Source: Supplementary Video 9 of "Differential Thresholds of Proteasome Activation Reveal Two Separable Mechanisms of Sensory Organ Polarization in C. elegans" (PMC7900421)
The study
The authors film living Caenorhabditis elegans embryos to learn how head sensory organs, mouth and gut take shape, and what the proteasome activator RPN-6.1 does in this. RPN-6.1 is depleted by injecting double-stranded RNA into the mother; the strength of depletion varies between embryos.

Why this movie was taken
To compare organs with an apical lumen in control and depleted embryos. Four embryos are stacked vertically: the top one is from a control injection, the lower three are RPN-6.1 depletion. Green is PAR-6, an apical polarity protein marking sensory organ pores, excretory pore, pharynx and intestine. Magenta is a mir-124 promoter reporter marking amphid sensory neurons and their dendrites, plus a few other ciliated neurons. Spinning-disk confocal projections, dorsal up/left side view, lima bean to 1.5-fold stage. The clock runs 00:00 to 01:24 (read as h:min; 22 frames, so about 4 min apart). Scale bar 5 µm. Yellow asterisks and arrowheads were added by the authors.

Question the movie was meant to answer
Does RPN-6.1 depletion change how the pharynx and intestine form, and if so, how?

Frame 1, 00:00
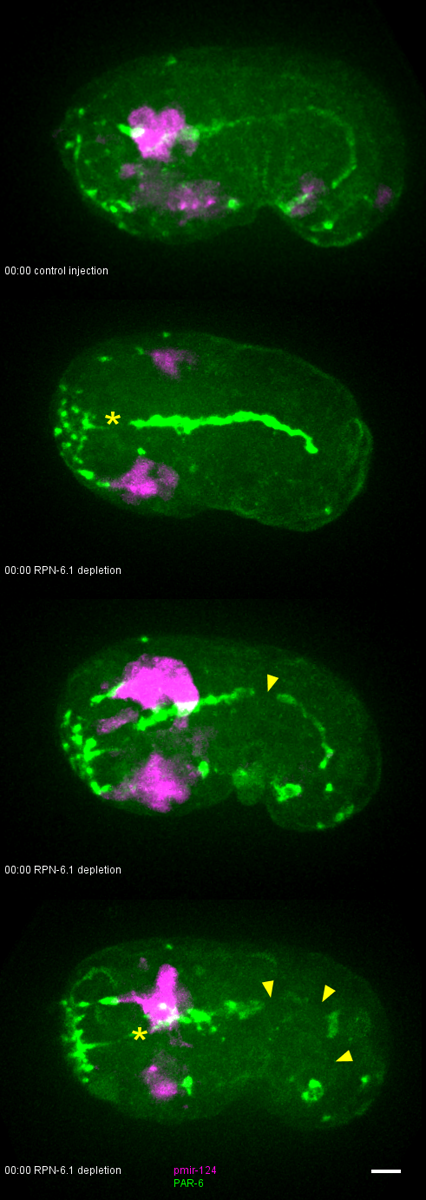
The *C. elegans* embryo is building its digestive tube and head sense organs from cells that have just become epithelial. Normally, gut and pharyngeal precursors place PAR-6 on the surfaces facing their shared midline. Pharynx and intestine form such axes separately, and valve cells link them (PMC3764189); the pharynx joins the mouth later, between the comma and 1.5-fold stages (PMC4395870), probably through arcade cells. In the head, amphid neurons, reported by mir-124 promoter activity, end at PAR-6-rich sensory pores. RPN-6.1 supports proteasome activity, so its depletion asks whether protein turnover is needed for these apical surfaces to form and connect.

At around lima bean stage, the control has a thin PAR-6 line bending through pharynx and gut, but neither end is linked: about 10 µm separates it from the nose, and the gut line stops short of the hindgut. A gap behind the nose, as in the first depleted embryo (asterisk), is therefore not yet abnormal; that embryo's tract is continuous but thicker. In the second, a break of about 3.5 µm lies roughly where pharynx should meet intestine. In the third, pharyngeal PAR-6 is patchy, and the gut shows one compact block and a very faint strand; a ring nearer the tail is probably hindgut. A faint strand also runs from its nose toward the pharynx. Because PAR-6 still concentrates locally, polarity is not abolished; joining seems more affected. One frame cannot tell delay from failure.

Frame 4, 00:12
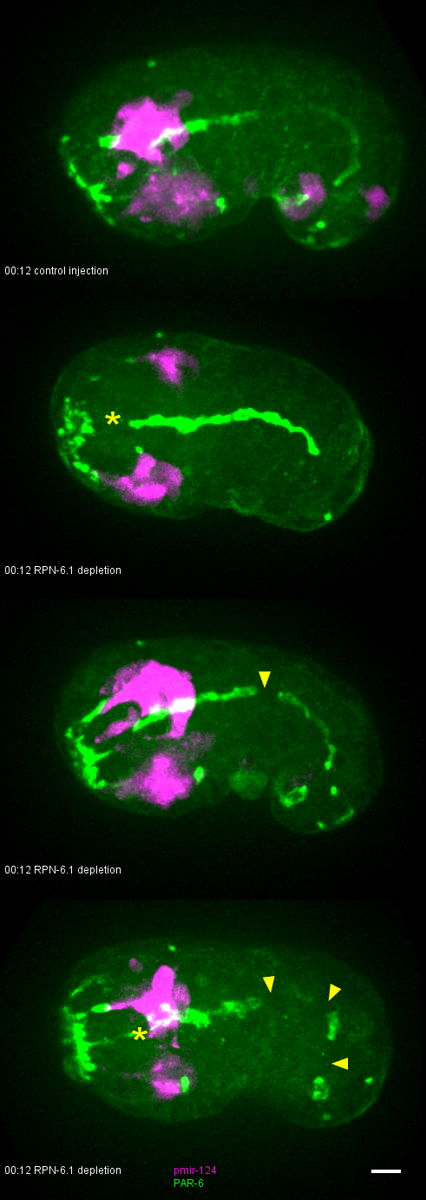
The control pharynx is strengthening its shared apical surface. PAR-6 along the pharyngeal midline becomes brighter, narrower and more continuous, while the gut line stays thin, so the pharyngeal cells are probably adding and compacting apical material on a tract already laid out. Its front end is still well short of the nose.

The first depleted embryo keeps its thick tract and its gap behind the nose, which the control still shares. In the second, the pharyngeal and gut segments sharpen somewhat, but their facing ends hardly approach each other. The third keeps its compact gut block apart from the pharynx and the probable hindgut ring, and still has the faint strand reaching from nose to pharynx. Local apical accumulation without joining inside the gut fits a problem in connecting the domains, though slow development remains possible.

Head morphogenesis continues even so. In the second and third embryos, the PAR-6 spots at the nose gather into denser clusters, probably as sensory pores assemble. In the second, one mir-124-positive amphid group also extends a process across the pharynx, perhaps axons entering the future nerve ring. Depletion therefore has not simply halted the embryo.

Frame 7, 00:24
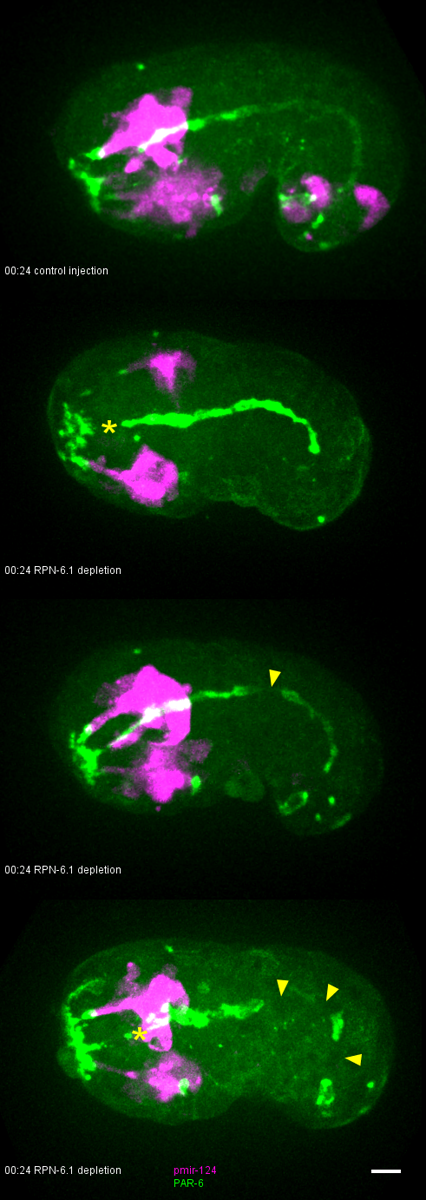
The second depleted embryo has joined its pharynx to the nose. The front of its pharyngeal tract tapers forward and meets a thin PAR-6 spur from the nose cluster between 00:20 and 00:24, probably as arcade cells complete the link. The control pharynx also extends forward, narrowing its gap from about 9 to 7 µm, but has not yet connected. RPN-6.1 depletion therefore does not block this step in every embryo.

The same second embryo fails farther back: the break behind its pharynx persists, and PAR-6 on the pharyngeal side of it fades. The control's gut line remains traceable around the bend but does not thicken.

In the third embryo, the faint strand between nose and pharynx comes apart, leaving a spur on the nose and a small PAR-6 fragment near the pharynx. An early connection is probably being lost. Its gut block brightens without spreading toward its neighbours. The first keeps its thick tract and a gap of about 5 µm behind the nose.

In the control, the amphid pore and the dendrite behind it move up to the tightening nose cluster, as expected if migrating epidermis tows the dendrite tips forward (PMC6400498). The first embryo's nose foci stay more dispersed. In the second and third, mir-124-positive processes continue to grow, probably as axons.

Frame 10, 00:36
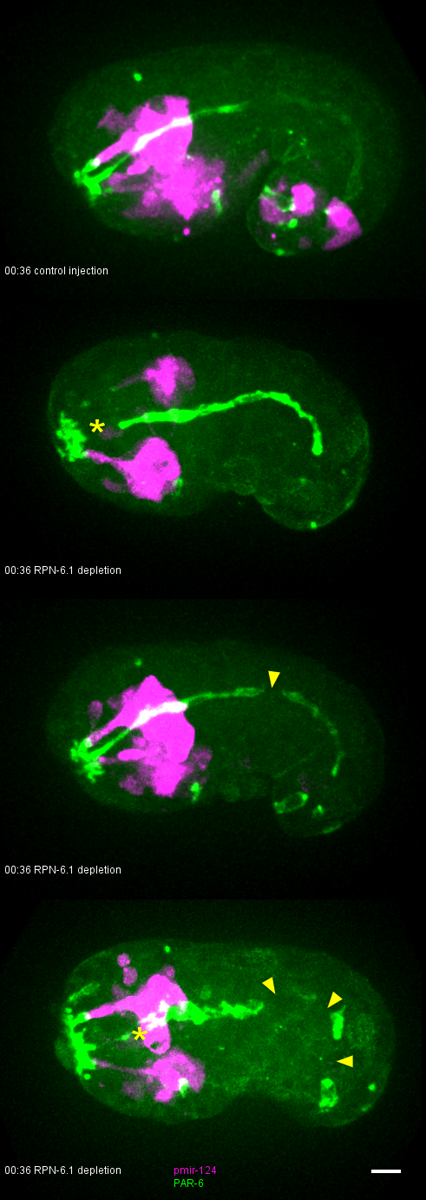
The control embryo has now joined its pharynx to the nose. The tapering front of the pharyngeal tract closes its last gap between 00:32 and 00:36, and a thin, unbroken PAR-6 strand now reaches the sensory-pore cluster beside the amphid dendrite. Arcade cells probably make this link, which in other embryos forms between the comma and 1.5-fold stages (PMC4395870).

The control is also elongating: its tail tip moves about 7 µm along the ventral side toward the head, while the depleted embryos' tails move much less. Early elongation is normally driven by epidermal contraction, so depletion may slow body shaping too. The control's gut line dims, most at 00:32, then begins to return nearer the tail, probably because the tract tilts or changes depth.

The first depleted embryo draws its nose foci into a compact cluster that one amphid dendrite appears to reach, so pore assembly is late rather than blocked. Its thick tract still ends about 5 µm behind the nose. The second consolidates its nose–pharynx strand, but its break farther back persists. In the third, the fragment of the broken nose strand remains isolated, and the gut block stays separate. Connection therefore fails at different places in different embryos, and a uniform delay looks less likely.

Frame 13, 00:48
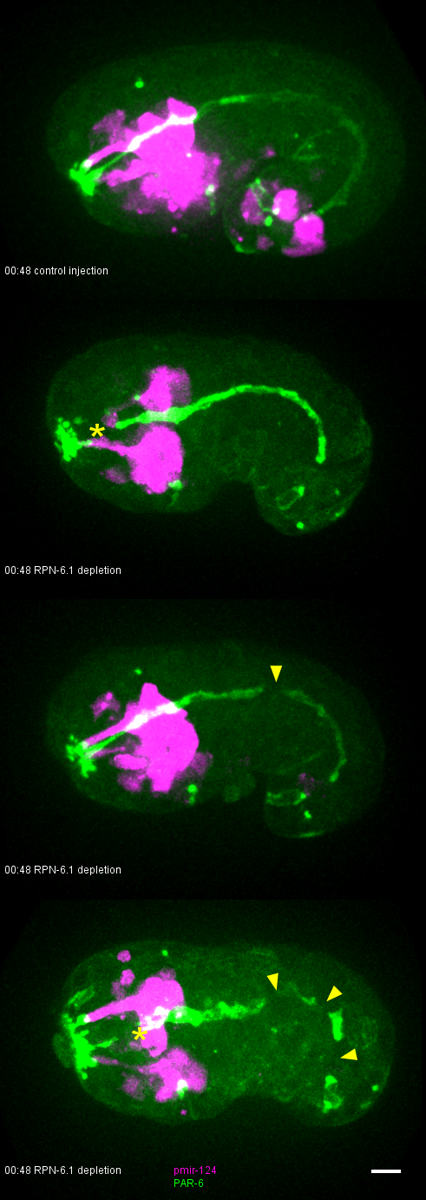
The control embryo is bringing its gut and hindgut apical surfaces together. Its tract now runs unbroken from nose through pharynx and around the gut bend, and the end of the gut line brightens as it approaches the elongated PAR-6 ring of the probable hindgut among the mir-124-positive tail cells. A gap of about 4–5 µm still separates them. The gut line recovers much of the PAR-6 signal lost at 00:32.

The third depleted embryo also gains apical material: a faint strand between pharynx and gut block becomes clearer, yet gaps remain on both sides. These gut cells can still polarize, but their surfaces do not join. At its head, the fragment of the broken nose strand has merged with the spur on the nose cluster, leaving the pharynx farther from any PAR-6 link. The second embryo keeps its nose connection and its break farther back.

In the first, the tail bends further ventrally and a ring like the control's hindgut appears there, so body shaping is slow, not absent. Its two amphid groups, probably left and right, converge over the pharynx, largely because the embryo is rolling. The nose cluster tightens, but the tract still ends short of it.

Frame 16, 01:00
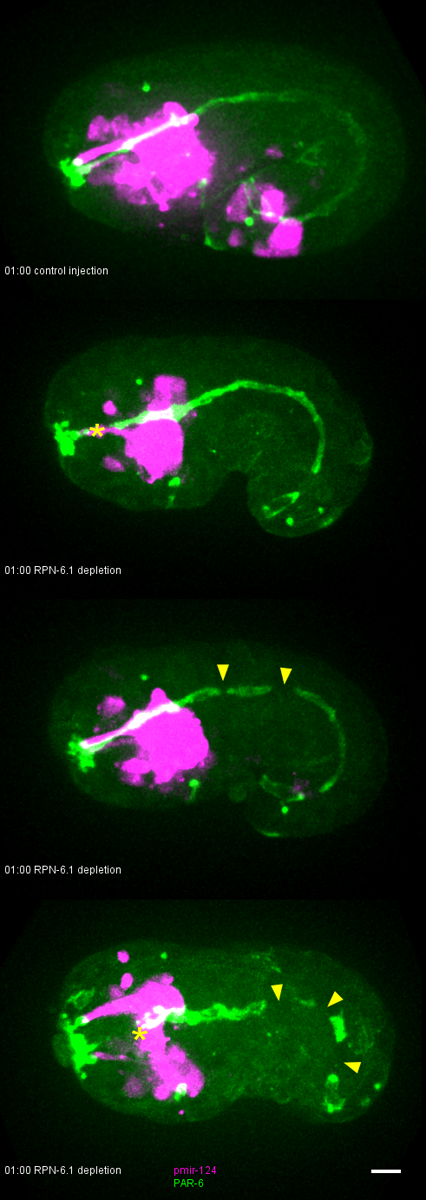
Depletion now appears to undo connections as well as prevent them. In the second embryo, the stretch of tract just ahead of the old break thins at 00:56 and parts by 01:00, stranding a short PAR-6 segment between two gaps. Mere delay would not split a continuous surface, so maintenance probably fails too. The split comes while the tail slides about 4 µm headward, so the cells may be failing to hold their apical domains together under stretch; in other work, gut cells lacking PAR-6 develop more such gaps as the intestine elongates (PMC8245128). The segment may be anterior gut or valve, so I am less sure the original break marks the pharynx–gut junction.

The control completes the opposite step: its gut line meets the hindgut ring at 01:00, while its tail advances about 5 µm. One PAR-6 tract now runs from nose to hindgut, so normal junctions tolerate this shape change.

The third embryo keeps its strand beside the gut block, still unjoined at either end; the spur of its broken nose strand shrinks into the nose cluster. In the first, rolling brings an amphid dendrite across the gap behind the nose; that overlap cannot establish that the gap has closed. Its tail moves only about 2 µm, and the third's hardly at all.

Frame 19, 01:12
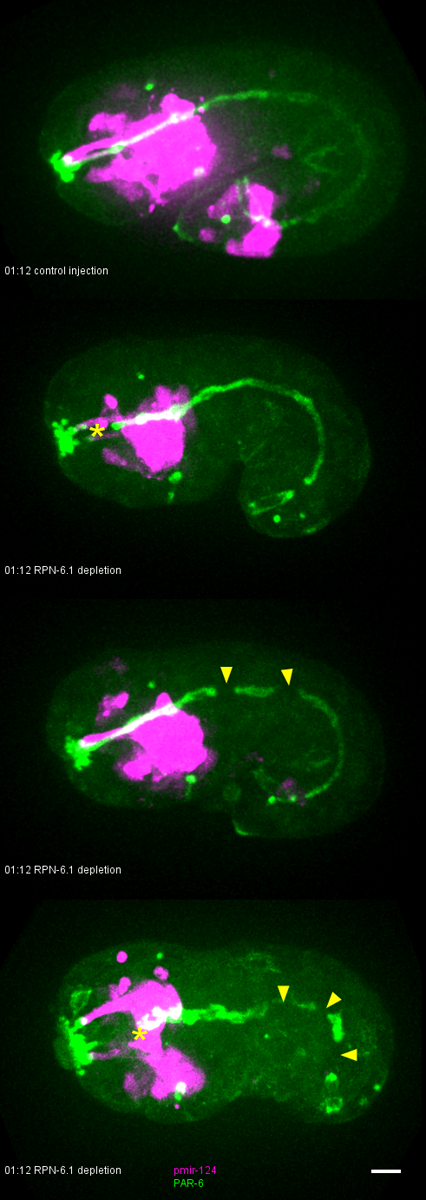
The second depleted embryo's separated apical segments draw apart rather than rejoin. Its newer, more anterior gap opens to about 3–4 µm, mostly within 8 minutes, and the stranded PAR-6 piece becomes slightly shorter and more compact between blunt ends. The cells within each piece probably stay joined and pull their apical surface together, while their attachment to neighbours is lost. This strengthens the case for failed maintenance, although membrane separation itself is not visible with this marker. At the other end of the same gut, however, the PAR-6 line meets the hindgut ring by 01:12, so this embryo can still make new connections. Its tail slides forward about 5 µm, nearly matching the control.

In the first, the amphid dendrite moves off the tract, exposing a rounded front end still short of the nose cluster. The apparent link at 01:00 was therefore overlap, and the pharynx remains unconnected to the mouth. Its gut tract stays continuous but thins around the bend as the tail curls. The third keeps its gut block separate and hardly elongates, while the strand ahead of it begins to reach toward the pharynx.

The control tail slides further forward beneath the head. Its gut PAR-6 dims around the bend but remains traceable, probably because the tract is stretched or lies deeper.

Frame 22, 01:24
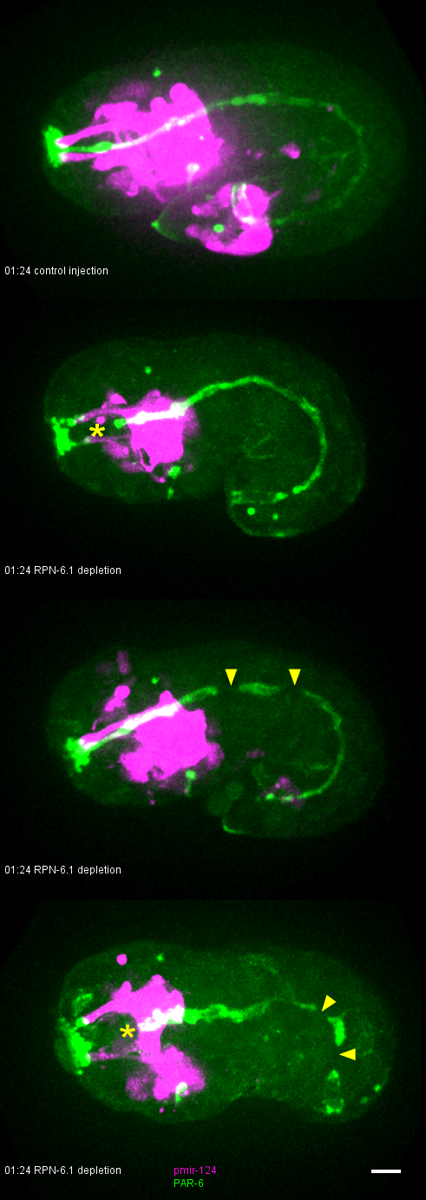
The third depleted embryo extends its apical tract by one step: a thin PAR-6 strand, clearest at 01:16–01:20, now bridges the pharynx to the strand lying ahead of the gut block. These cells can still add and join apical surface, late. The gaps on both sides of that block remain, however, as does the one behind the nose.

The control keeps its continuous tract. As it rolls, its two amphid dendrites separate and show more plainly the PAR-6 strand between pharynx and nose, swollen just behind the nose. At 01:16 the tail slips back by less than 1 µm and the gut line nearly vanishes; by 01:24 the tail has advanced further and the line has returned, so the tract probably left the imaged depth during a roll or early muscle twitch rather than broke.

The first depleted embryo's tract still ends in a bright, rounded bulb 4–5 µm behind the nose, and the pores at its amphid dendrite tips lie slightly behind the nose cluster. At its other end, the gut closes to within about 1 µm of the hindgut ring as the tail curls a further 4 µm, so progress at the rear outpaces the mouth connection. The second's two gaps persist, with no sign of repair. Depletion thus spares apical polarity but leaves joining incomplete and, at least in the second embryo, probably unstable.

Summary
Gut and pharyngeal cells place PAR-6 on surfaces facing their shared midline. Joining these surfaces builds one digestive tract, while amphid dendrites are drawn to sensory pores. The control had a thin pharynx–gut line at 00:00, unlinked at both ends. Its pharynx joined the nose at about 00:36 and its gut met the hindgut at about 01:00, giving one tract from nose to hindgut while the tail advanced far beneath the head.

The depleted embryos still polarized, but joined their apical surfaces incompletely. The first kept a continuous tract, thick at first, that ended about 5 µm short of the nose throughout and nearly met the hindgut by 01:24. The second joined nose to pharynx at about 00:24 and gut to hindgut by 01:12, but had a break behind the pharynx from the start; another opened ahead of it by 01:00 and widened. The third lost a faint early strand between nose and pharynx and kept a separate gut block, although a late strand extended from the pharynx toward it. Nose PAR-6 foci compacted in every embryo, and amphid dendrites reached or came close to them. The second elongated nearly like the control, the first late, and the third hardly at all.

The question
Yes: in these embryos, RPN-6.1 depletion leaves pharynx and intestine discontinuous. PAR-6 still accumulates apically, but the tract fails to join at the mouth (first and third embryos) or within the pharynx–gut region (second and third). Frames from 00:36 onward show the mouth defect best, because before then the control has the same gap. The second embryo's new break at 01:00, and probably the third's broken nose strand at about 00:20, suggest that continuity is also lost, not just late to form. Known work supports such a mechanism: without PAR-6 in the gut, apical gaps become more numerous as the intestine elongates (PMC8245128).

The answer is partial. The movie shows one control and three variably affected embryos, and it ends before later recovery could be seen. The first embryo folds its body later than the control, so its mouth gap could still be partly delay. PAR-6 marks apical surfaces, not cell boundaries or an open lumen, so missing cells, lost adhesion and local loss of PAR-6 cannot be separated. Nor does it show that proteasome activity changed.

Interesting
The first depleted embryo's pharyngeal tract is thicker and brighter than the control's at 00:00, then slims from about 2 to 1.4 µm, mostly after 00:48. Slow PAR-6 turnover or late compaction of the midline could explain this. Confidence is low, since the signal is saturated and depth and expression may differ; PAR-6 photobleaching recovery and three-dimensional width measurements would test it.

The second embryo linked nose to pharynx about 12 minutes before the control, yet split farther back while its tail was sliding forward. A general delay cannot explain both. Stretch during elongation may pull weak joints apart; I am sure of the separation, less of the cause. Imaging junction and membrane markers, and weakening epidermal contraction, would test this.

In the third embryo, the patch nearest the tail is a small elongated ring like the probable hindgut ring of the other embryos. It may therefore be hindgut that formed without its gut connection, rather than an isolated piece of gut. Confidence is moderate; a gut-specific membrane marker with PAR-6 z-sections would distinguish these.

